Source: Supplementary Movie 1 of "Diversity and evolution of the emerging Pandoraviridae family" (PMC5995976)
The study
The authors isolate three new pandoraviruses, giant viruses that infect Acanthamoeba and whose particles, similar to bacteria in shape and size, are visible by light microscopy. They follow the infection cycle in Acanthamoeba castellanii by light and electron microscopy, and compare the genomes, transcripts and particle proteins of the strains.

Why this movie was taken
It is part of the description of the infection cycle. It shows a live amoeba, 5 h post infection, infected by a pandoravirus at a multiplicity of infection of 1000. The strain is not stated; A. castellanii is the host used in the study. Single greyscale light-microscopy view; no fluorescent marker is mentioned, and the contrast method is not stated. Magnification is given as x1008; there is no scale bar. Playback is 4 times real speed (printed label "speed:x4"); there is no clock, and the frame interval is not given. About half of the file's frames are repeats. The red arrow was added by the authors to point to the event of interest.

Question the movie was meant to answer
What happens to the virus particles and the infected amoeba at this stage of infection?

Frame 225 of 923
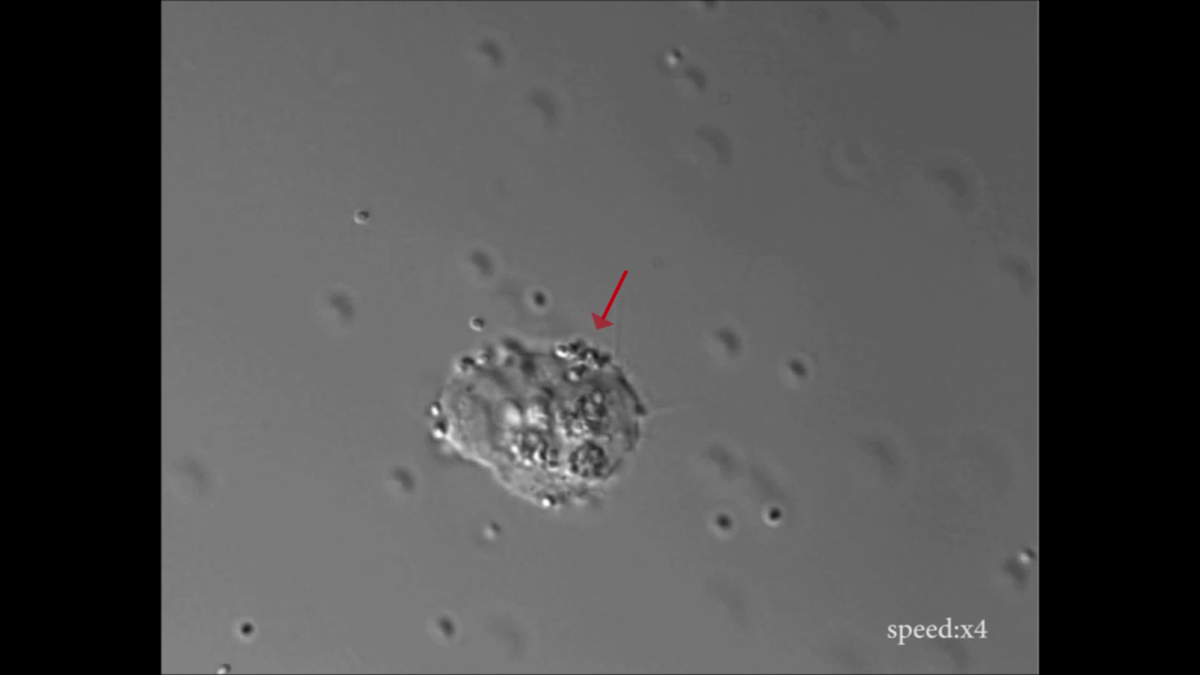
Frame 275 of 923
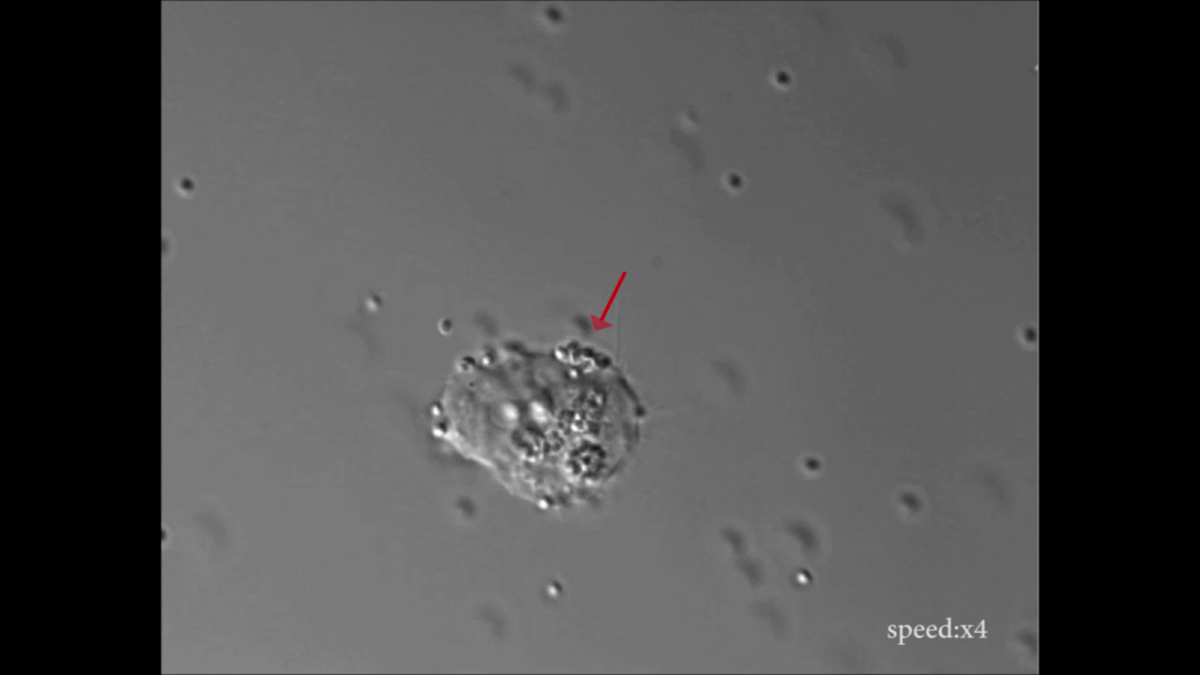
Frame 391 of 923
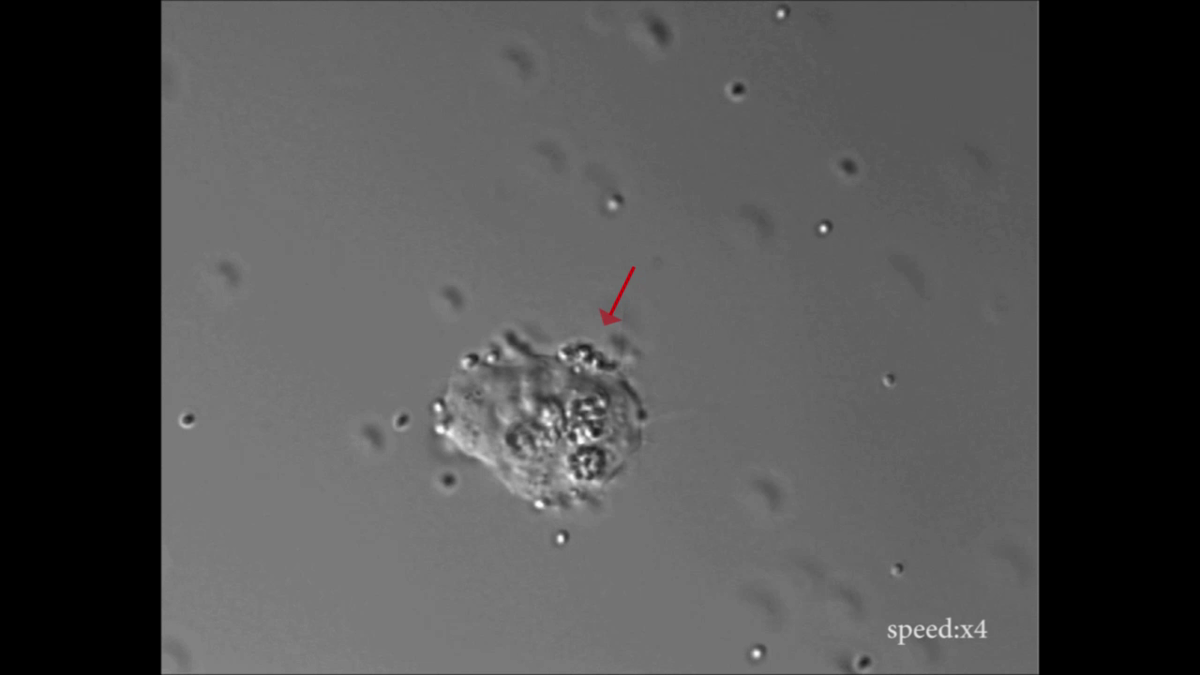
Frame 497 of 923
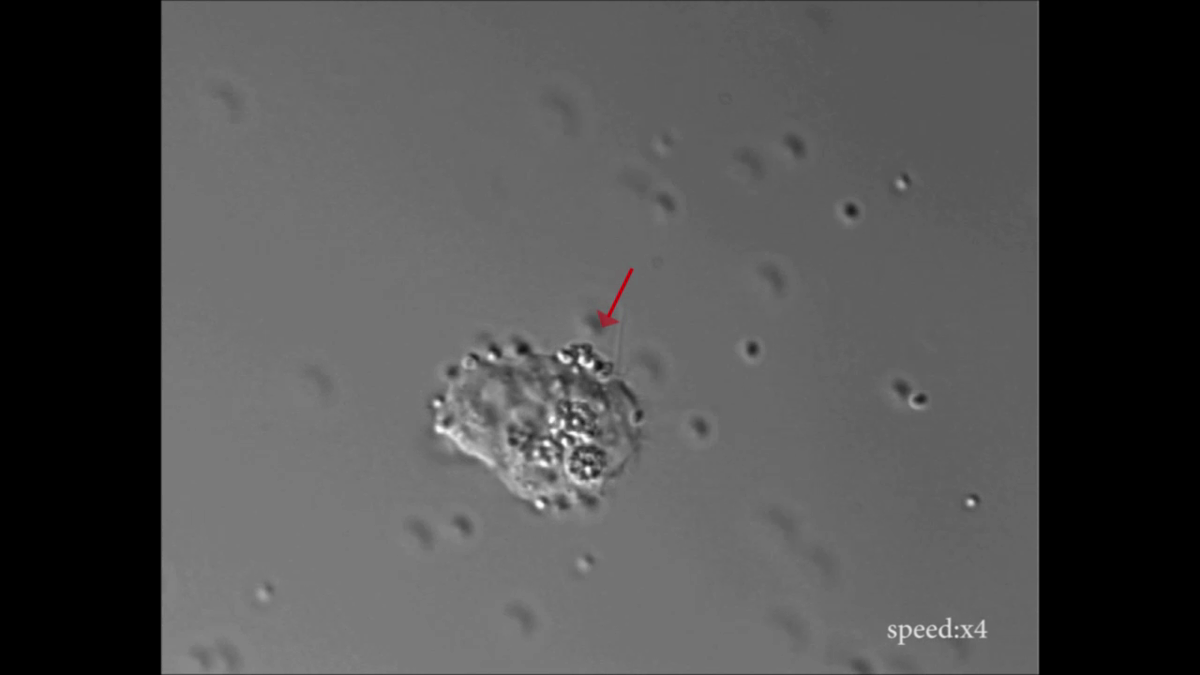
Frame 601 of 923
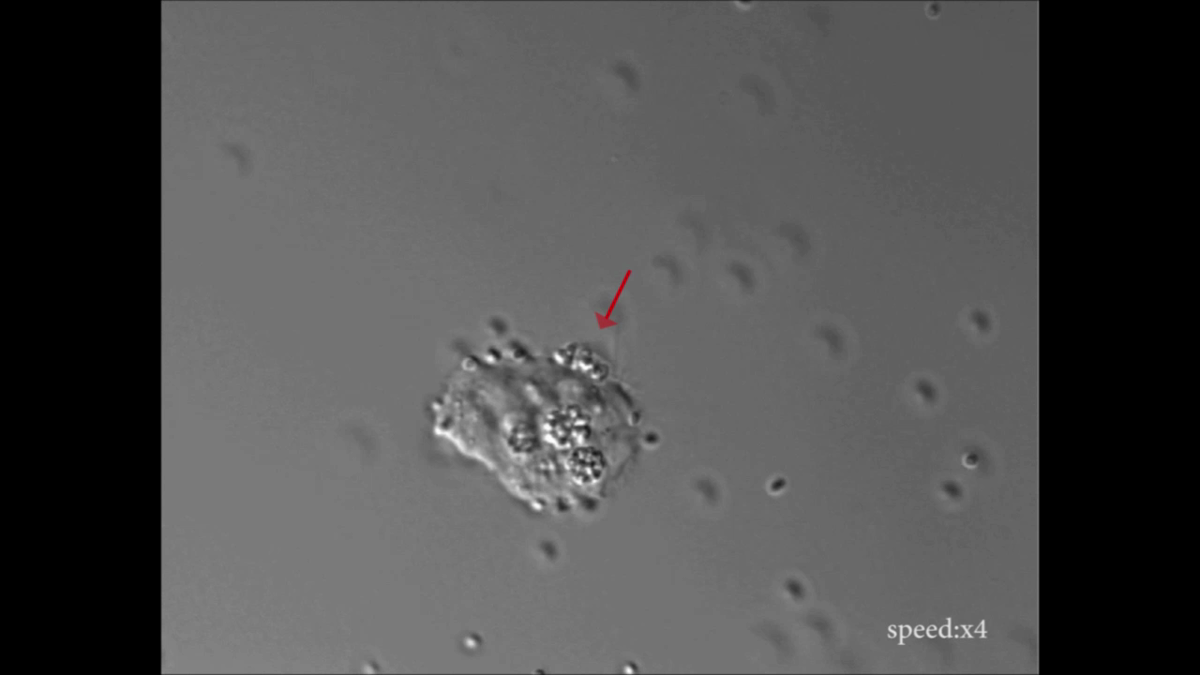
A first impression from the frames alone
Exposed virions stay together as a cohesive raft and do not disperse. Seen: after the packet flattens onto the surface it keeps a compact, raised shape of one to two layers for the rest of the movie. It moves with the cell while nearby free virions wander. The virions jostle but mostly do not leave. Inference: adhesion to the plasma membrane alone would not obviously hold virions stacked away from it. A sticky vacuolar matrix, virion-to-virion contacts or a thin unresolved membrane could hold them. Such clumped release could deliver many virions to the next amoeba at once.

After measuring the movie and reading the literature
Released giant viruses linger as a surface clump
In the one release event filmed, an amoeba opened a pocket of giant viruses to the outside and most of the particles stayed as a loose, jostling mound on the cell surface while probably one left at once; what holds the mound there was not tested.

The movie follows one amoeba in which one packet of pandoravirus particles opens at the surface. The question is whether the exposed particles hold together as a raft, and by what. The second half cannot be answered here: no membrane stain, third dimension, flow or second event is available.

In this 1 of 1 event most of the group stays. From frame 225 to the end a mound persists at the marked site with no downward trend in area, a coarse measure that could hide the loss of one or two particles. It is about two particle diameters thick in the focal plane. When the cell shifts late in the movie the mound ends up displaced almost equally, although midway it was up to 9 px out of step with the cell edge. Free particles move tens of pixels within 50 frames, so unattached particles would be expected to scatter.

Two facts narrow the claim. First, the packet is not wholly cohesive. Before the reader's interval one particle emerges from the mouth, rests on its lip and leaves; a second, blurred, hovers above. Their origin inside the packet is inferred. After frame 225 no unambiguous departure is seen, but passers-by make small losses undetectable. Second, staying on this surface is ordinary: seven of seven chosen perimeter spots keep their place between frames 225 and 760, with correlation over 50 frames of 0.94-0.99 against 0.61-0.93 in the raft. Static cell edge raises the first figure. The raft overlaps the lower packed vacuole (0.72-0.91), but also cytoplasm (0.50-0.86), and the upper packed vacuole differs (0.50-0.87). So internal mobility does not identify what holds the raft.

I favour retention on the everted pocket by general surface adhesion and crowding, at about even odds. The outer layer is the best argument for something more, but a single DIC plane cannot tell stacking from a curved surface or thin lamella. No lid is resolved and none is excluded. Delivery of many virions to another cell is not seen.

The paper names the event exocytosis and, in the passages read, says nothing of what follows. A reviewer had asked whether particles could be entering; the movie was the reply. Fig. 1a shows a cell lined with particles and small groups, without comment. At 5 h and MOI 1000 the packet could hold inoculum. Vacuoles holding several giant-virus particles, and Legionella-filled vesicles excreted by Acanthamoeba, are known. I found no account of the fate of an expelled pandoravirus group: a modest, real behaviour with an untested cause.

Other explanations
1. Residual membrane or incompletely opened sac, about 20%. For: compact outline; mobility overlaps the lower intact packet. Against: that overlap extends to plain cytoplasm, and the raft is steadier than the upper packet, so it is weak support; a particle left through the mouth; no envelope resolved.
2. Virion-virion or matrix cohesion, the reader's favoured idea, about 20%. For: the outer layer stays without visible contact to the cell body; P. massiliensis has peripheral sugars and fine fibres (PMC6932959). Against: free particles in the field mostly move singly (seen, not counted); one particle left at once; no matrix visible.
3. Projection: a curved surface or thin lamella makes one adhered layer look two-deep. Included in the best explanation; a single plane cannot exclude it.
4. Origin: egested inoculum, not progeny. At MOI 1000 and 5 h, before the 8 h the text gives for mature virions in vacuoles, this stays open. It changes the meaning, not the retention.
5. Other or artefact, about 10%; freeze or arrow artefact below 5%: decoded frames change throughout, one near-duplicate in 461 intervals, and the mound follows the cell, not the arrow.

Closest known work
Nearest opened: PMC5995976 (source), the same event, named exocytosis only. Nearest independent: PMC5838162 Cedratvirus (passages), vacuoles with one or more particles, some apparently outside the membrane; the authors could not tell outside from inside protrusions; fixed cells, different virus.
PMC6916057 Orpheovirus (passages): several particles per vacuole, exocytosis, SEM of released particles; no fate over time.
PMC9879987 (passages): pandoravirus released by lysis or exocytosis; no clumps mentioned.
PMC10303339 (passages): A. castellanii excretes Legionella-filled vesicles said to aid transmission; bacteria, membrane-bound.
PMC6932959 (passages): peripheral sugars and fibres on P. massiliensis, adhesion not tested.
PMC5900056 (passages): Cryptococcus expelled from Dictyostelium.
PMC8857278, PMC6950457, PMC6048876 (passages): nothing on clumped release.
PMC7158717, PMC7224179, PMC6336878 (search abstracts only): en bloc spread in vesicles; Tupanvirus-induced bunches of cells.
Left as new: a live record, in one event, that most of an expelled pandoravirus group stays on the host surface while rearranging.

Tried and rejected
Area as a virion count: rejected, blur and focus dominate. Whole-cell phase correlation for drift agreed only roughly with the mask centroid; local templates used. Background patches as a decorrelation control: mostly empty, the few values unreliable; free-particle tracks used. Unequal patches replaced by size-matched ones. Reading raft mobility as equal to a closed packet: withdrawn, since cytoplasm scores the same and the two packets differ. Low-contrast stretch for an enclosing membrane: DIC rims only. Dark particles near the raft at 347-515: not separable from passers-by. First script failed for memory. Not run: a frame-by-frame departure count after 225 and a count of free clusters.

